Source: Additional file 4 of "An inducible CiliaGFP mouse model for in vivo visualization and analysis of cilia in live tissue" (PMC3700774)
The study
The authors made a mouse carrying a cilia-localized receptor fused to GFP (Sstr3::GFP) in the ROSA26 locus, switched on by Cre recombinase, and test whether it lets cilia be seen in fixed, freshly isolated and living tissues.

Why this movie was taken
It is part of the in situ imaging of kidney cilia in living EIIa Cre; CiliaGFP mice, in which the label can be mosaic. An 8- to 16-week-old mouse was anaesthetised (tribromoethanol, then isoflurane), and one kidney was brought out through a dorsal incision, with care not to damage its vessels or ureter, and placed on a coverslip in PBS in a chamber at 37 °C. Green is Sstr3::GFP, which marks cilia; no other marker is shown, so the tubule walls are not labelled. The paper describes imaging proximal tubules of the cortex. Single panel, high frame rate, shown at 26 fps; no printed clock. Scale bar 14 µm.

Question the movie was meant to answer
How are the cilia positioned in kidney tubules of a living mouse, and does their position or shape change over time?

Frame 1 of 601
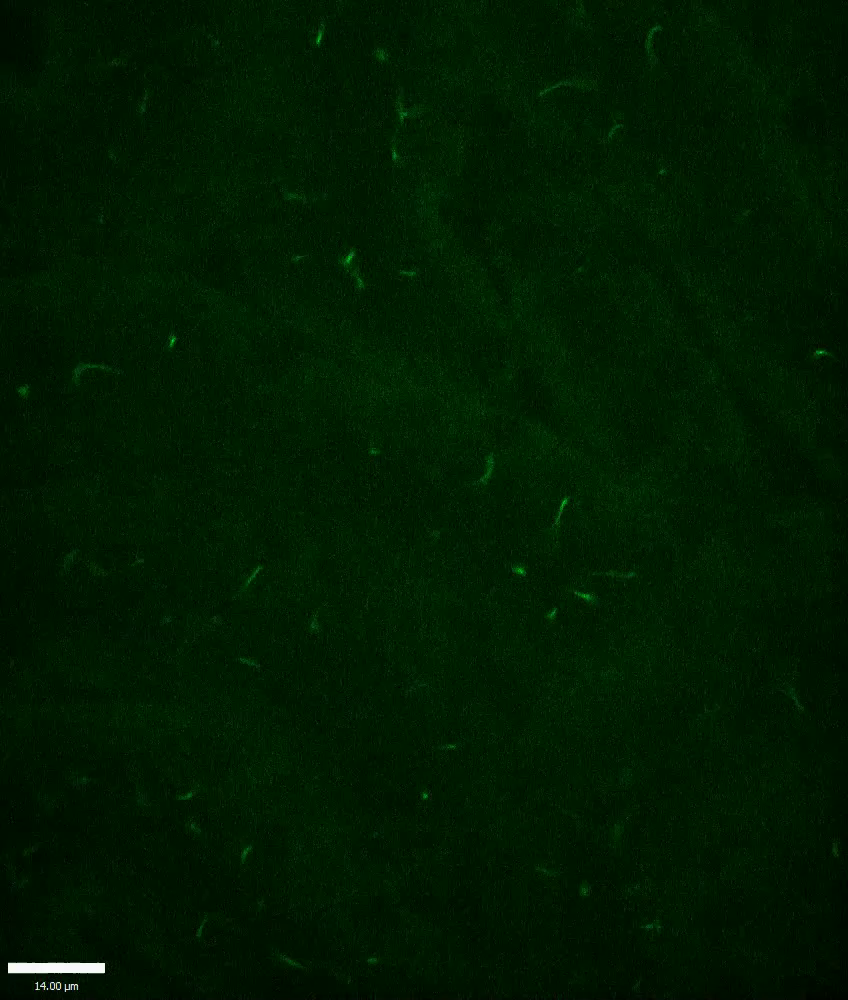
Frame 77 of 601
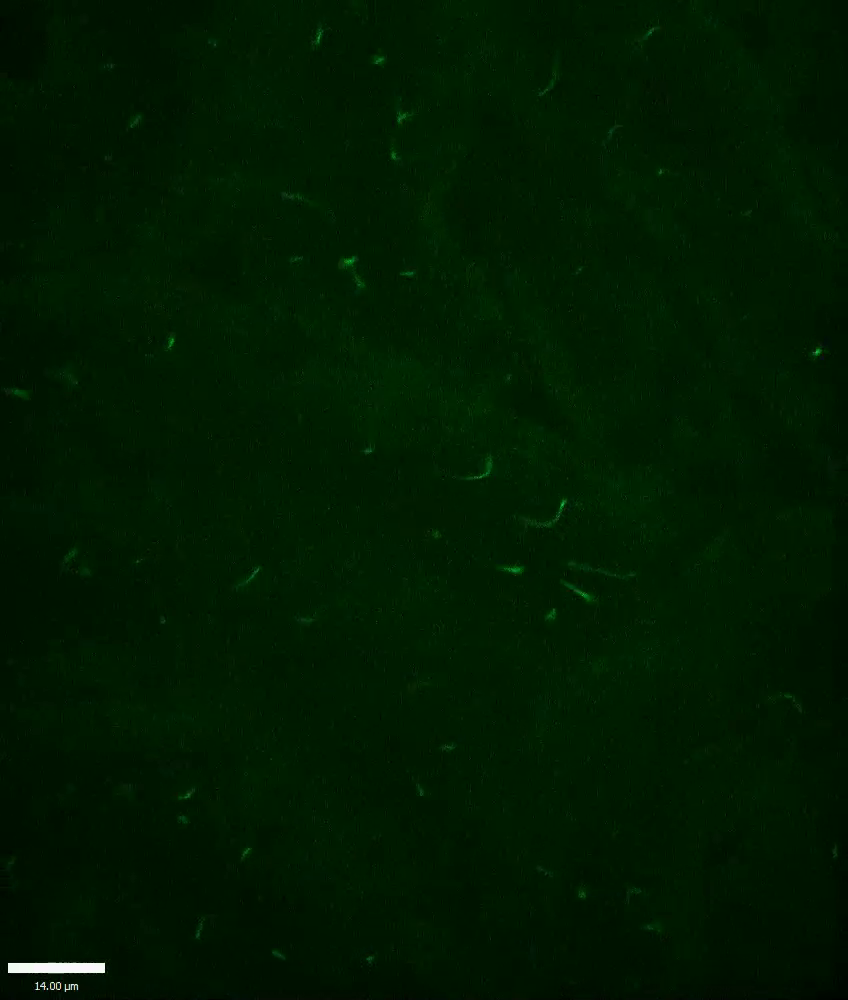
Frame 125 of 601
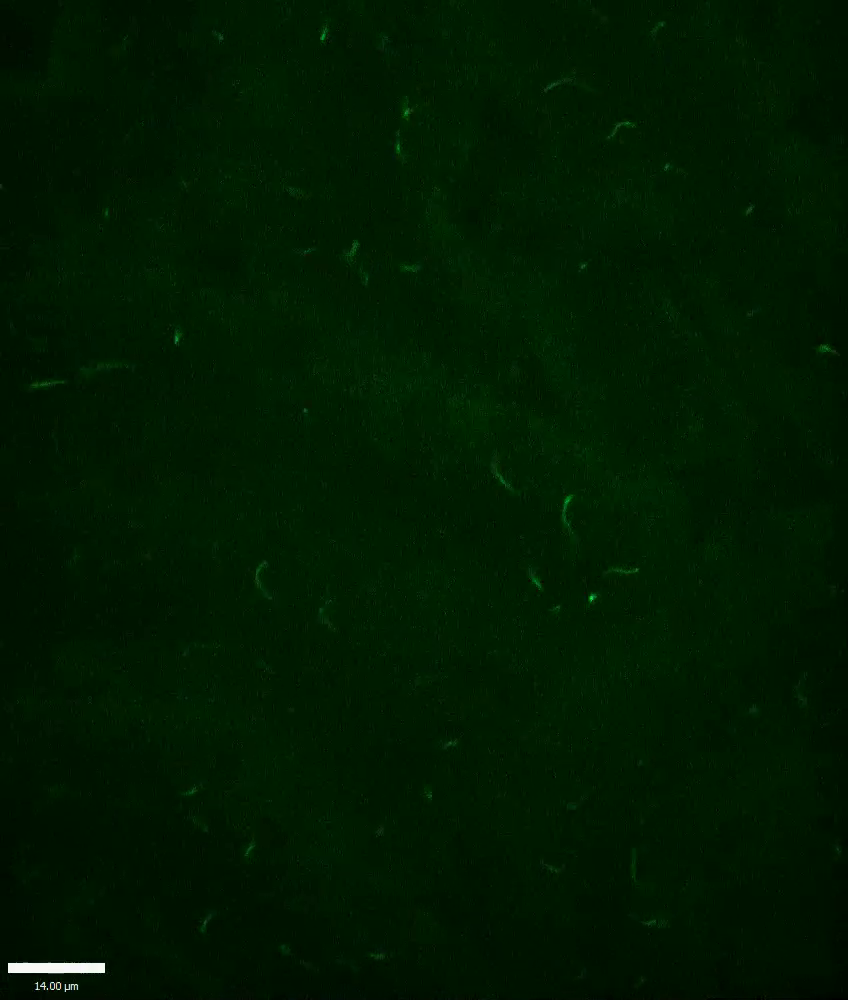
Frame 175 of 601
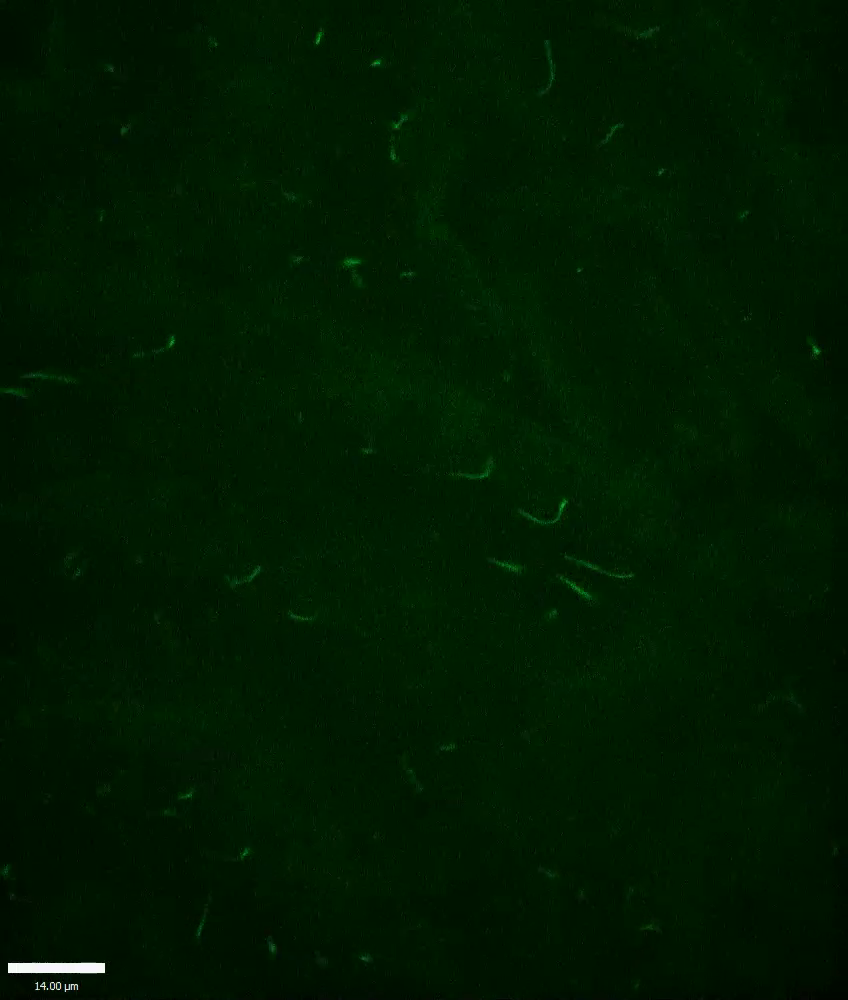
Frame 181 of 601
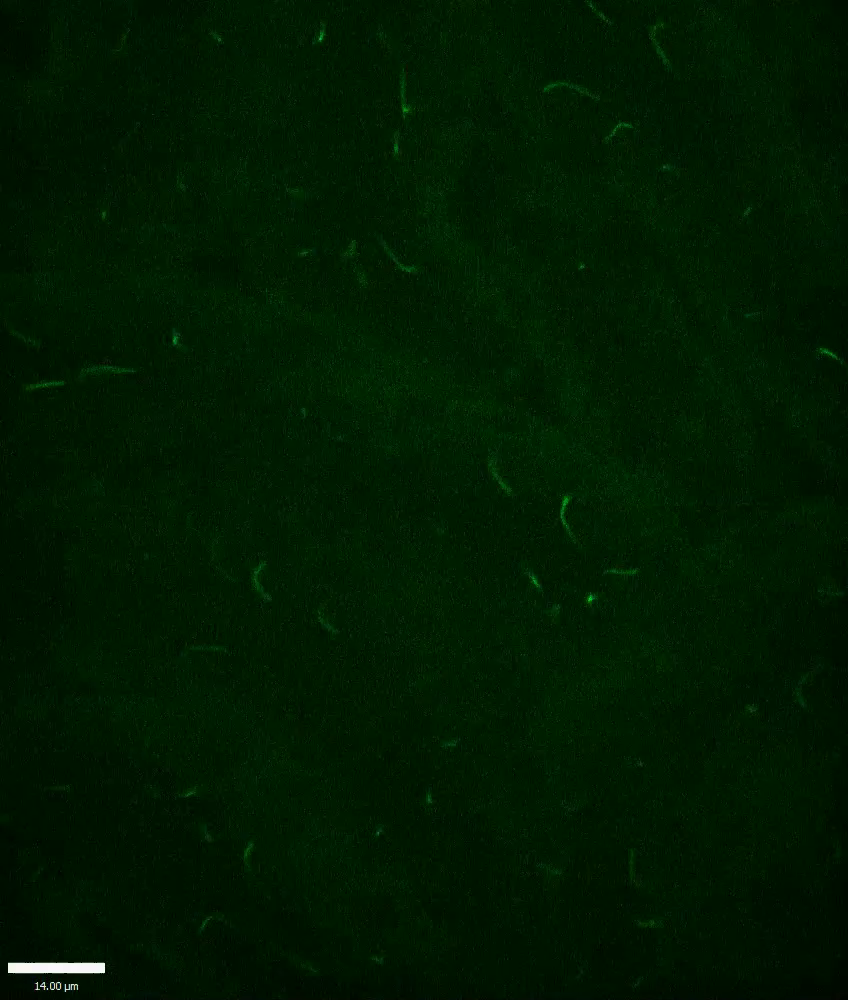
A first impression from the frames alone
Cilia appear to experience fully reversing flow rather than pulsating one-way flow. Seen: the far pair swing almost 180° about fixed bases, the longer one projecting about 8 µm either way, and the central pair curve past upright to the opposite side in frames 263, 271, 345, 463 and 601. Established: primary cilia generally bend passively, and filtrate moves onward on average. Inference: the oscillating part of the flow probably exceeds the steady part here, so a cilium acting as a flow sensor would receive an alternating stimulus with little obvious mean. A commentary on the study already describes pulsatile motion, so the less expected point is the reversal. It could arise from compliant tubules squeezed by the pulse, or from preparation effects such as the kidney resting on a coverslip. Flow itself was not imaged.

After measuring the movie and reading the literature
Kidney cilia swing past upright both ways
In one living mouse kidney, 9 of 11 tracked hair-like cilia swung to opposite sides several times a second; the fluid may briefly run backwards, but flow was not measured and a naturally bowed resting shape could also explain it.

The two tests that would decide this, a tracer for flow direction and the unloaded shape of the same cilia, cannot be made from this movie. The nearest substitute, file 5, is mixed. So the swing is confirmed and its cause is left open.

Primary cilia of the kidney are thought to be passive rods that lean with the filtrate. A rod that is straight at rest should lean one way under one-way pulses and return only to upright. Here, 9 of 11 tracked cilia point to opposite sides in the two extreme phases, and 6 of 7 with a measurable stalk cross its axis. These cilia were chosen as large and clear. The longer far cilium reaches about 7.5 µm either way, with arms almost 180° apart, and the central pair are on the stated sides in the named frames. Tissue moves less than 1 µm. Below the centre only 1 of 3 cilia reverses, so the first reader's location is partly right.

Dwell at the two ends is similar in five cilia, but the longer far cilium and the field-wide motion score are uneven. Ten of 11 tracked cilia point leftward in the same phase, so a common push on the kidney is possible; by eye, others follow different directions.

Reversing flow with the pulse is the leading reading, at about even odds. File 5 shows why not more. When oscillation stops, its best-placed cilium sits at one extreme of its swing, and both isolated beats are one-sided excursions with return. One-way pulses on a bowed cilium would look like this. The cilium then creeps toward upright, which suits a dying residual flow, but its last frames show the arrest angle again, after changes of view. File 3 shows no sustained large swing.

The paper reports the back-and-forth motion, a 106° arc biased downstream, and pulsatile flow. Fig 4A already shows Y-shaped cilia and Fig 4B/C a slight upstream excursion. It does not say flow reverses; nor does the commentary, nor the passages read of a later model. What is left as new is the wide sweep to both sides in this one field, and an untested suggestion about flow. An exposed kidney pressed on a coverslip could produce it. The deciding experiment is a filtered tracer imaged with the cilia, then their shape in the same plane after flow is stopped.

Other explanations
1. One-way pulses on cilia with a bowed or tilted resting shape (about 35%). For: file 5 arrest posture equals one extreme, 2 of 2 isolated beats are one-sided, and the last frames show the arrest angle again. Against: the creep toward upright after arrest; neighbours lean the same way (by eye), which random curvature would not give. The nearly flat, 180° swing of the far pair does not separate this rival from reversal.
2. Preparation-made sloshing from tubules squeezed by the pulse in an exposed kidney on a coverslip. This is a cause of true reversal, so it lies inside the main 50%. For: tissue moves 0.45-0.8 µm with the beat, most tracked cilia share a direction, 5 of 11 mice oscillated. Cannot be separated here.
3. Projection or focus (about 12%). For: cilia on the near or far wall are seen end-on, so modest tilts either way read as 180°. Against: Y-shaped cilia share a continuous stalk.
4. Active beating (about 3%). Against: synchrony, and stopping at death.
5. Bulk shift of the image: rejected.

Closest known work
Nearest: PMC3700774 (source, opened). Same movie; reports the oscillation, arc and pulsatile flow. Left as new: the large sweep to both sides in 9 of 11 tracked cilia, wider than the reported 106°, and the untested suggestion of reversed flow.
PMC3700750 (commentary, opened): 'pulsatile and coordinated back and forth motion'; no reversed flow.
PMC8533031 (opened): model of pulsatile flow in an elastic distal tubule, citing the source as evidence of pulsatile flow; passages read do not discuss reversal at cilia.
PMC8210690 (abstract only): dye transit for single-nephron filtration; nothing on reversal within a beat.
Other searches gave no reversing tubular flow in vivo; only openly licensed titles and abstracts were searched.

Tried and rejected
Bulk shift of the kidney as the cause: 9 of 9 dots move under 1 µm. File 5 as a clean reading of the unloaded posture: the view changes abruptly near frame 199, the first tracker failed afterwards, and the later axis fits may follow a different part of the cilium. One lab direction for all cilia: not rejected; 10 of 11 tracked agree, while the overlay shows others by eye that do not. First spectral attempt ran out of memory, redone. Folding to find fast and slow strokes was not attempted, because half-rate sampling leaves the time direction ambiguous.

